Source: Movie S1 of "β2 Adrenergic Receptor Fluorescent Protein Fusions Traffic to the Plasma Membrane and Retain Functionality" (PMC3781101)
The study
The authors fuse seven fluorescent proteins to the carboxyl terminus of the mouse β2 adrenergic receptor (β2AR), a G-protein coupled receptor, and test the location and function of each fusion in cultured cells.

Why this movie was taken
It is one of a set of live recordings, one per fusion, made with the agonist isoprenaline. A single mouse olfactory placode cell (OP 6 line), transiently transfected with β2AR::Cerulean, is exposed to 10 µM isoprenaline. Cyan shows the receptor fusion; there is no other marker and only one panel. Imaging is single-plane spinning disk confocal with a 60x oil lens. The methods give one image every 5 min for 20 min, but the caption calls this a one-hour time course; the file has 11 frames, so the exact interval is unsure. Whether the first frame precedes the drug is not stated. No clock or scale bar is visible in the frames supplied.

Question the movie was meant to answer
Does the distribution of the receptor fusion in the cell, or the cell itself, change during exposure to isoprenaline, and if so when and where?

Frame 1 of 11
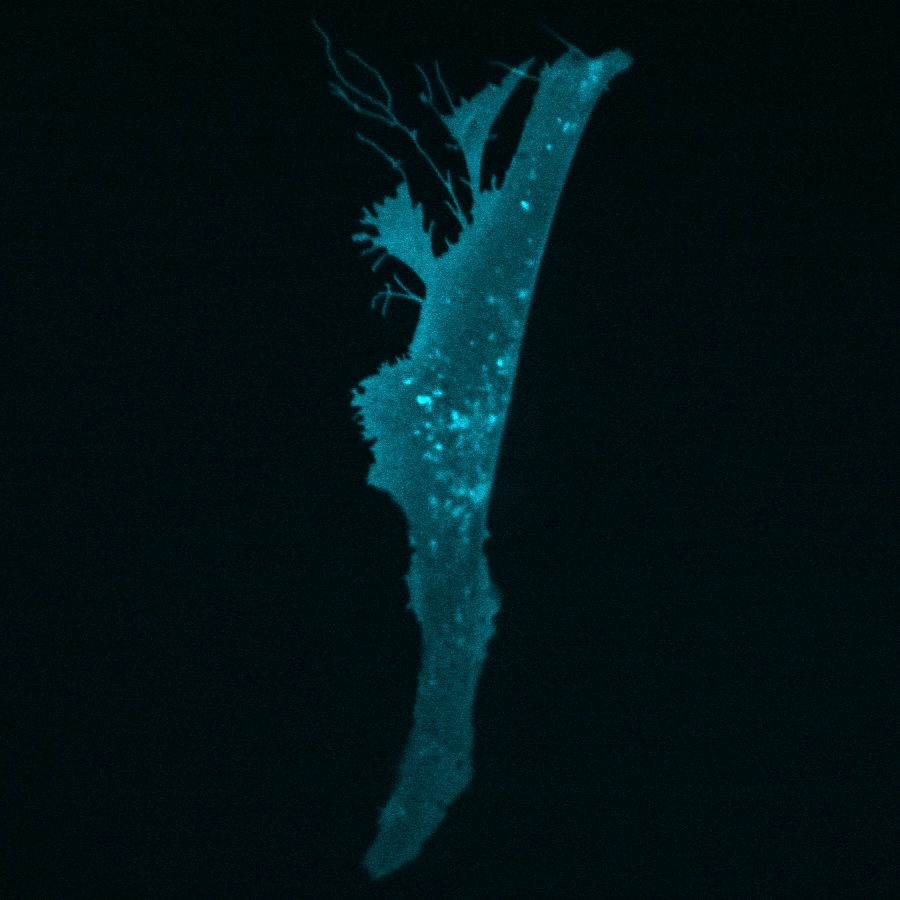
The β2 adrenergic receptor in this olfactory placode cell is a seven-pass membrane protein, and its Cerulean tag reports where the receptor is, not whether it is signalling. In other cells, isoprenaline binding makes the receptor activate Gs and raise cAMP. Kinases then phosphorylate its tail, β-arrestin binds, and clathrin-coated pits carry it within minutes into endosomes, for recycling or degradation. Because Cerulean sits on that same tail, the experiment asks whether the fusion still redistributes under agonist, and whether the cell changes shape.

Much of the receptor now appears to be at the surface: it forms a smooth sheet, two to three times brighter in the fringed lamellae than in the narrow tail, and fills the thin branched processes. OP6 cells naturally carry many filopodia, which this receptor fills (PMC4626089), so these are probably filopodia or retraction fibres. The broad sheet suggests that the focal plane lies near the attached membrane. A broad bright patch at the tip, beside fine processes, is probably a ruffle of folded membrane.

A second pool already sits in bright puncta, clustered in the mid-body with a few along the arm toward the tip. They are probably endosomes or lysosomes, perhaps with newly made receptor in transit through the Golgi. Since this frame may or may not precede the drug, they could reflect constitutive traffic, overexpression or early agonist-driven uptake. Only a later change in their number or brightness can help separate these.

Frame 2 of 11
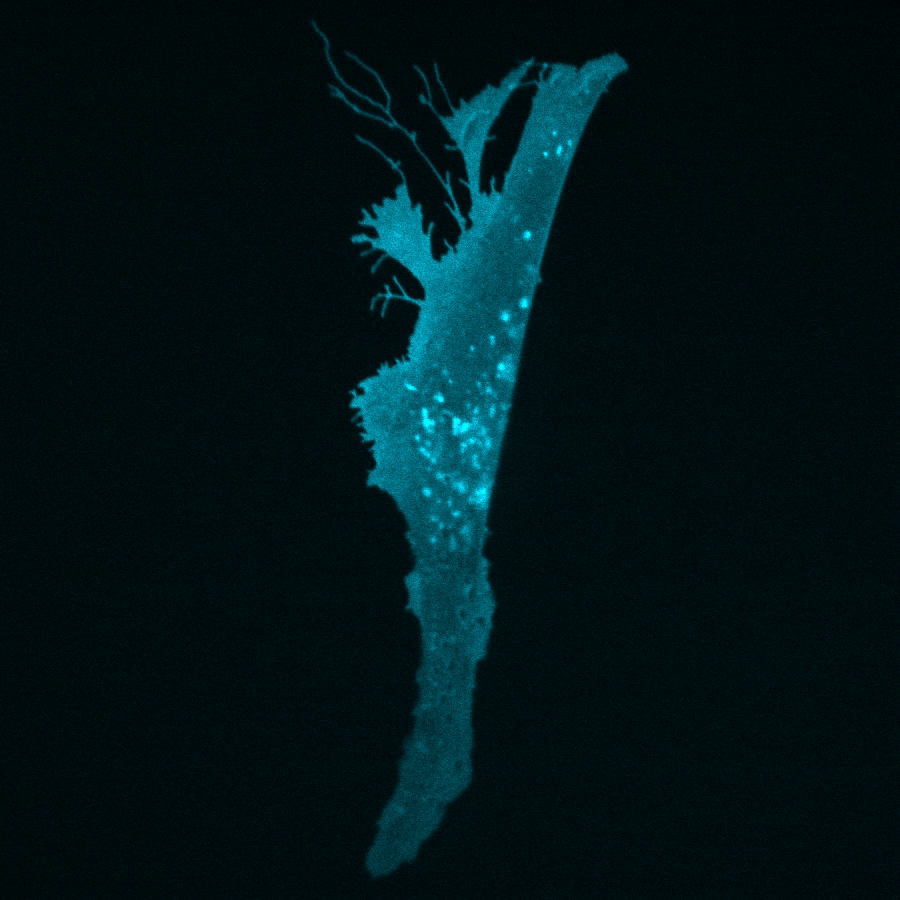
The receptor's internal pool is on the move, and in the arm it moves inward. The bright puncta there can be matched, and those nearest the tip have jumped toward the mid-body by about 3% of the cell's length, while those beside the mid-body shift far less. Dynein carrying endosomes along microtubules could do this, as could an inward flow of the arm's cytoplasm.

The tip changes at the same time: its broad bright patch and the fine processes around it have largely gone, probably a collapsing ruffle rather than departing endosomes. Its withdrawal and the inward step could share one cause, but one interval cannot show that.

Mid-body puncta are regrouping and look more clumped; most cannot be matched one to one. Sheet, lamellae and tail are all about a fifth brighter, an imaging change and not new receptor. Allowing for it, puncta gain only modestly on the sheet, so early agonist-driven uptake is possible but not shown; constitutive traffic and vesicles crossing the focal plane would also fit.

The lamellae and long branched processes barely move, suggesting stable attachments. Only the tip and the lateral edge of the upper tail, which draws back slightly, remodel, so there is no whole-cell shape response yet.

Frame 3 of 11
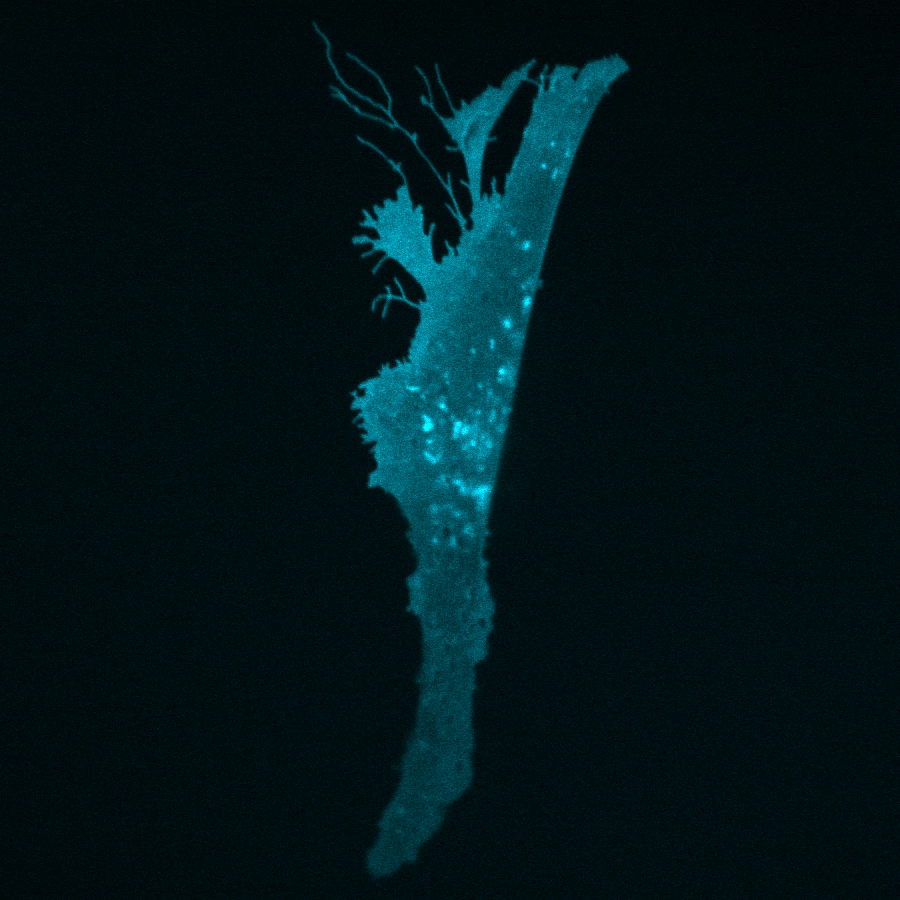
The receptor's arm puncta keep travelling toward the mid-body, with a clear gradient along the arm. Those nearest the tip again step by up to 2–3% of the cell's length, the next by about 1%, and those beside the mid-body hardly at all. The same direction twice makes real inward movement likely. A gradient is what flowing or shortening cytoplasm would produce, though dynein acting on more mobile endosomes near the tip could produce it too.

In the mid-body, the small puncta below the main cluster look softer and fainter, with several still in their former places. They have probably slipped partly out of the focal plane, so this is not good evidence of fusion or loss. Some larger puncta lie closer together, including a short chain that now runs into the cluster at the smooth, straight edge, where docking or fusion is possible.

The receptor still fills the membrane sheet and lamellae, apart from a small overall dimming, so bulk agonist-driven internalisation is not yet visible.

The cell's outline holds, except at the inner corner of the tip, where the slit behind a fine strand lengthens: the first sign that membrane there is pulling apart.

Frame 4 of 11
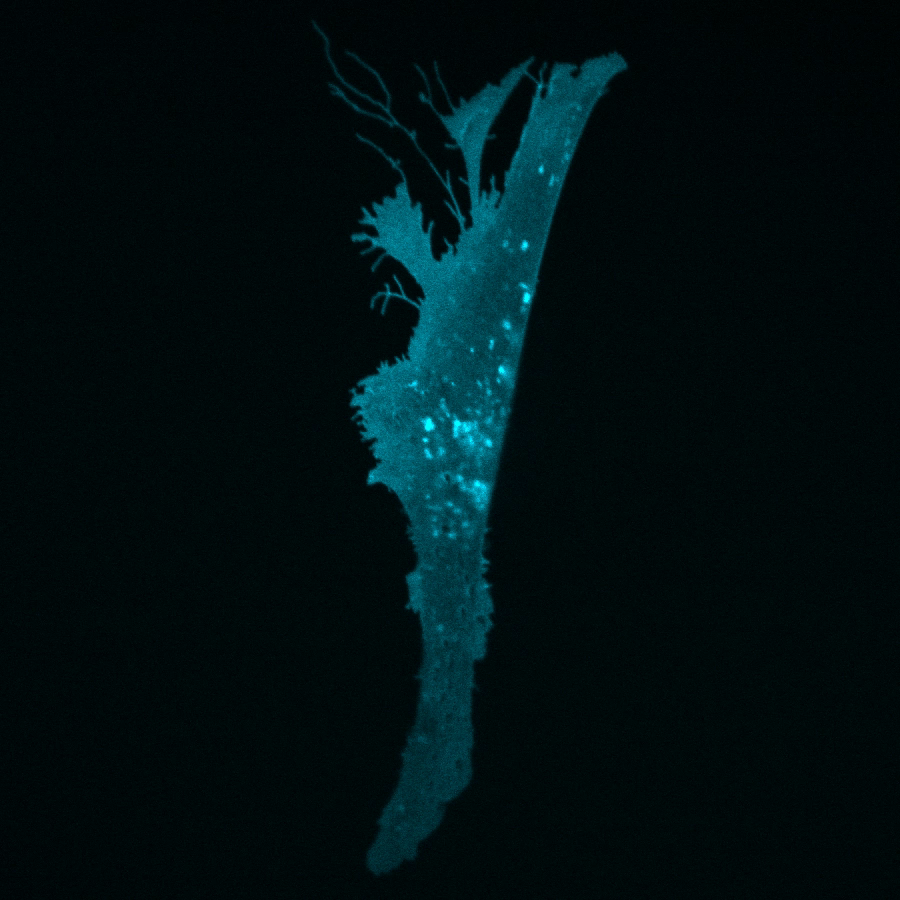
The balance between the receptor's surface and internal pools may be starting to tip. Relative to the surrounding sheet, mid-body puncta carry about a fifth more signal than in the last frame, in dense clumps at the centre and against the straight edge. Agonist-driven endocytosis feeding endosomes would produce this.

However, the puncta are also crisper, and the straight edge now shows as a thin rim beside a darker interior, as if the plane cut slightly higher or more sharply through the body. That alone would raise the contrast of vesicles. The sheet dims nearly everywhere, most in the lamellae and arm near the tip (by 15–20%) and little in the waist lamella, so no loss peculiar to the body is seen. Net internalisation is therefore only a possibility, to be judged by whether the trend continues.

The arm's inward flow of puncta slows sharply: those nearest the tip still creep inward, the rest almost stop. Movement this uneven is not a fixed tether, but a drive that varies. Small dark spots stand out more clearly in the tail, perhaps vacuoles or organelles lacking receptor.

The lamellae and branched processes keep their shape, but the concave margin of the waist begins to draw back and the slit at the tip's inner corner lengthens, so retraction has begun locally.

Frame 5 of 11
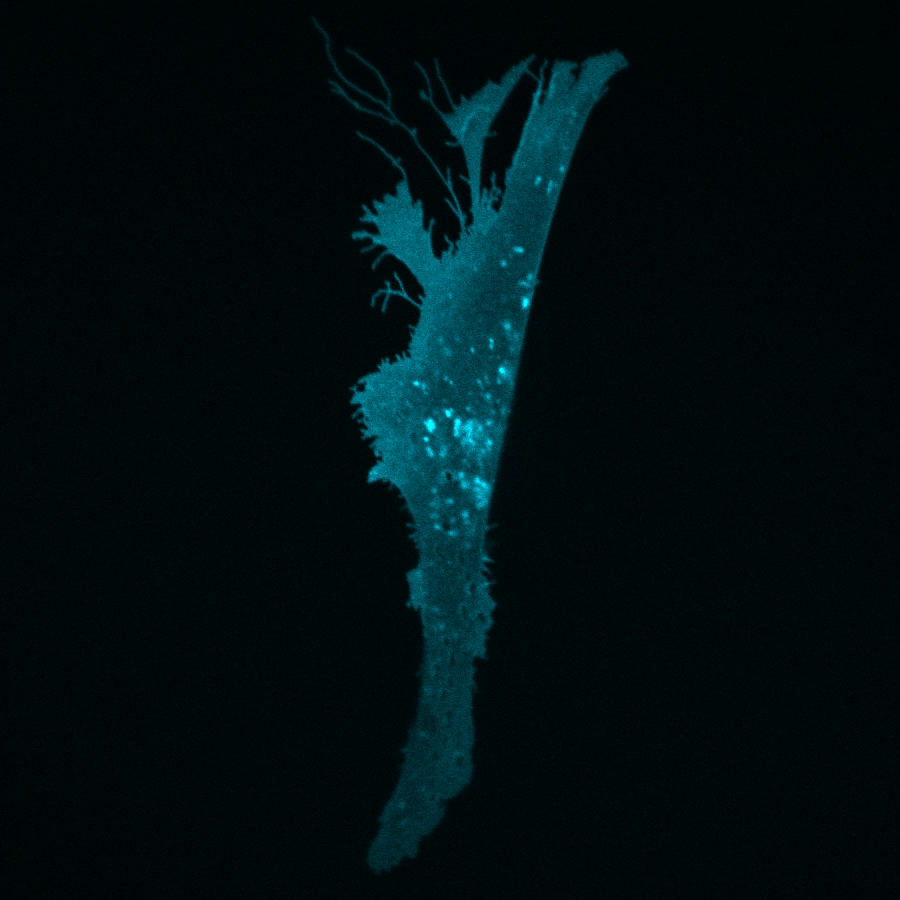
The cell begins to withdraw its margin at the waist. The smooth concave edge there has moved inward in its largest step so far, and short spikes now stand along the strip it vacated, as retraction fibres would when membrane pulls back between persisting contacts. Spikes also appear on the opposite side of the upper tail, where the edge hardly moves, so those are more probably filopodia.

The membrane tuft between the stalked lamella and the main tip has frayed into fine branches too, so retraction is local but occurs at more than one site; the overall shape holds.

The receptor's endosomal pool keeps remodelling. A compact bright punctum now sits between the two main mid-body groups, where a fainter streak lay before, through gathering, fusion or entry into the plane. The cluster against the straight edge looks looser, so clumping is not one-way. Arm puncta move slightly further toward the mid-body.

Mid-body puncta gain a little more on the sheet. The sheet itself dims by a similar few per cent over body, arm and most lamellae, with only the waist lamella unchanged. That pattern fits slow uptake, bleaching or focus equally well, so net internalisation is still unproven.

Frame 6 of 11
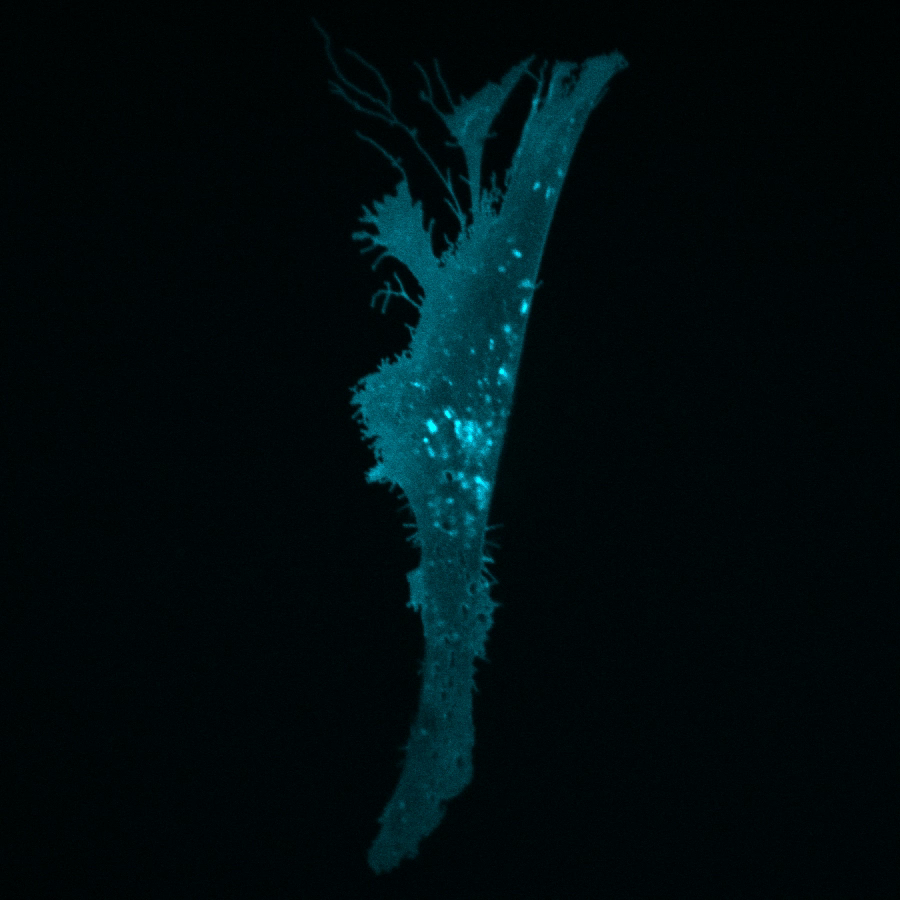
The receptor's endosomal pool has become steadier: most larger puncta can now be matched one to one, including the compact one beside the central cluster and the row along the straight edge. Persistence supports real, long-lived compartments over vesicles flickering through the plane. They may be late endosomes or lysosomes, but early endosomes are also likely, since in other cells internalised β2 receptor collects in EEA1-positive early endosomes (PMC3924264). Arm puncta shift a little further toward the mid-body, in the direction they have kept throughout, so inward movement continues slowly.

Mid-body puncta gain again on the sheet, by nearly a fifth. Continued uptake would fit. But the sheet dims mainly toward the tip, in lamellae and branched processes most, and not in the upper tail, a gradient along the cell that a slightly tilted or raised focal plane would also give.

The clearest change is at the edge. Along the concave waist, spikes stand in ground the membrane has left, probably retraction fibres. On the far side of the upper tail some reach beyond the cell's earlier outline, so they are probably filopodia, which OP6 cells make freely (PMC4626089). The tip sheet has now opened real gaps between its two lobes, so its collapse is under way while the outermost contact holds.

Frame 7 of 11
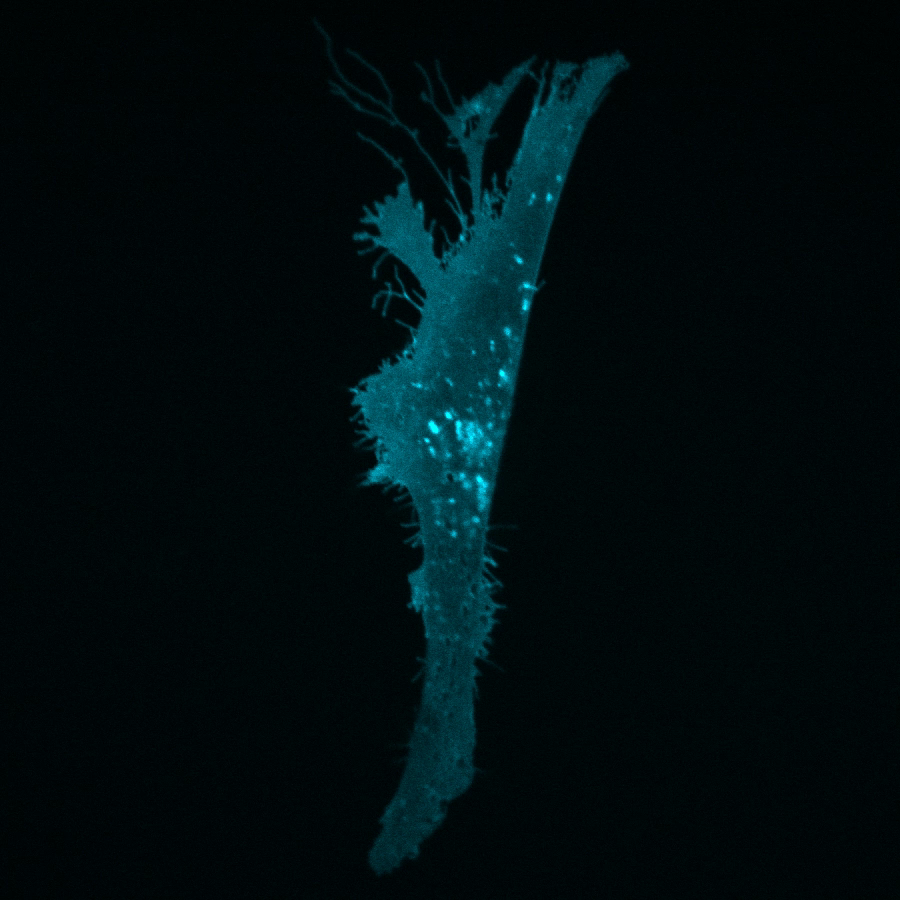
The cell is now losing membrane at its margins faster than its receptor-bearing endosomes are changing. The stalked lamella, intact until now, has opened dark gaps among brighter strands and spots, so the thin sheet is probably perforating as it withdraws between its attachments. The gaps between the lobes of the main tip widen as well.

Spikes along the waist and upper tail are longer and more numerous, and more of them now extend past the cell's original outline. Retraction fibres cannot do that simply by being left behind, so filopodia are growing or rising into view while the margin between them retreats. Agonist-driven cAMP signalling could contribute, since in other cells protein kinase A inhibits RhoA and reshapes the cytoskeleton (PMC3510439), but light stress or ordinary remodelling could do this too.

Most large puncta are again matched one to one. Those nearest the main tip step toward the mid-body by under 1% of the cell's length, continuing the slow inward movement; those farther down the straight edge barely move. Transport by dynein and drag by moving cytoplasm both remain possible.

The membrane sheet hardly changes, while mid-body puncta gain slightly on it. That favours a little more receptor in endosomes, without excluding focus.

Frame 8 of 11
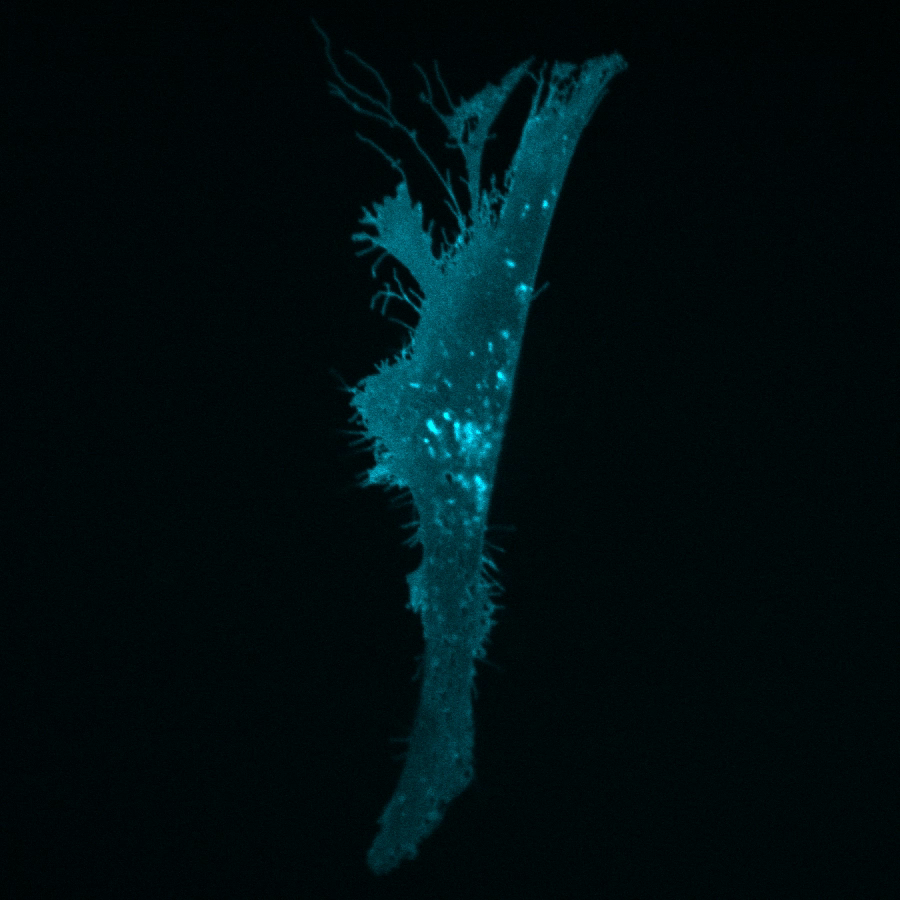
The cell's main tip continues to come apart. Gaps that had opened between its lobes now reach across the thin end sheet, and a slit separates the outer rim, leaving membrane strands stretched to the outermost contact. The solid arm behind them ends in a squarer, brighter front, probably membrane gathering as the sheet retreats. The long branched processes and outermost contact remain, so sheet collapse does not require their release. Rising contractility or weakening adhesion could drive this, but it cannot be assigned to isoprenaline from this cell alone.

The straight edge itself stays in place. The small spike on it is longer and reaches farther out than before. Since the edge beneath has not withdrawn, it is probably a growing filopodium, or one coming into the plane, and not a retraction fibre.

Puncta in the arm again step toward the mid-body, those nearest the tip most. With the straight edge still, they are not simply following it inward; they may move with cytoplasm draining from the tip, or by dynein. Of one neighbouring pair at that edge, only one punctum remains, through fusion or loss from the plane.

The mid-body clusters persist without clear gain, and the surface sheet shows no loss, so net receptor uptake does not advance here.

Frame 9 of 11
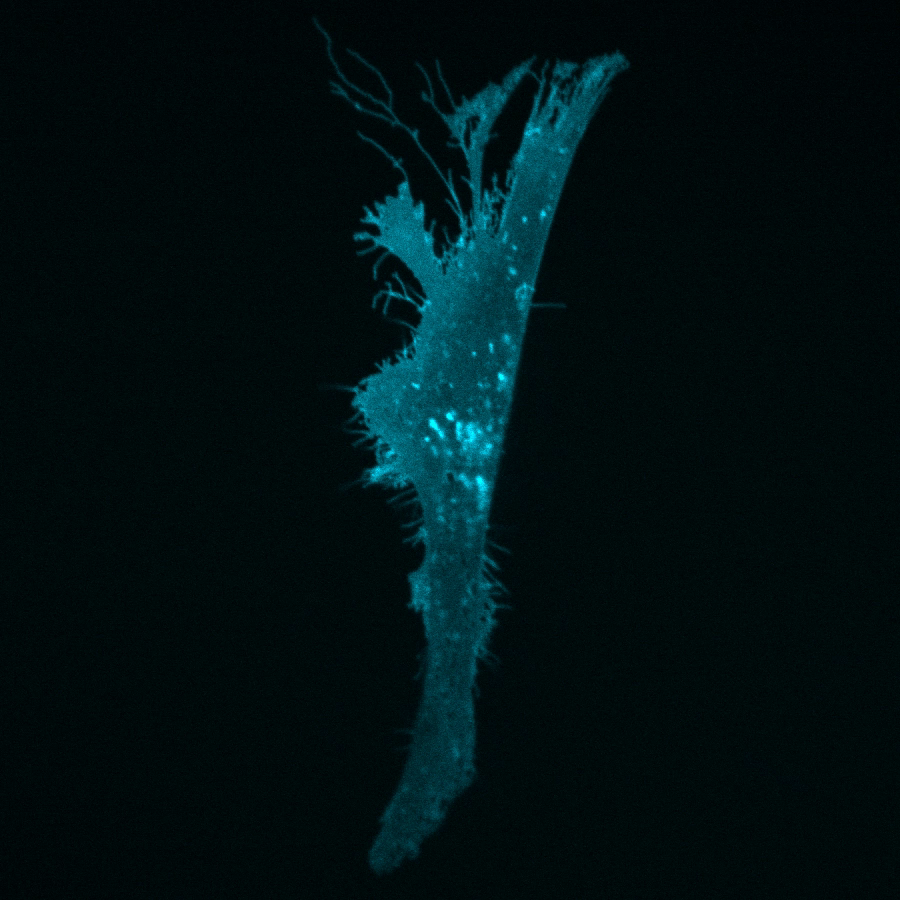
The cell's front arm keeps retracting from its tip while its receptor-bearing endosomes move the same way. Gaps in the tip sheet now cut deeper into the solid arm, and the web at the arm's inner base has drawn back slightly. The arm's matched puncta all step toward the mid-body, with the largest steps nearest the tip and almost none in the mid-body. That gradient fits cytoplasm flowing or shortening toward the body. However, the same gradient was present, with larger steps, before the arm's sheet visibly opened, so retraction of the sheet cannot be its only cause, and dynein could still contribute.

One compact punctum at the straight edge now looks like a small open ring with receptor in its rim. It could be a swollen endosome, a macropinosome or a ruffle entering the plane. The lateral spike beside it has swung and lengthened, so its end is free, as expected of a mobile filopodium. Filopodia around the waist also extend farther.

The mid-body clusters match almost one to one, without clear gain or surface loss, so net agonist-driven uptake remains unproven.

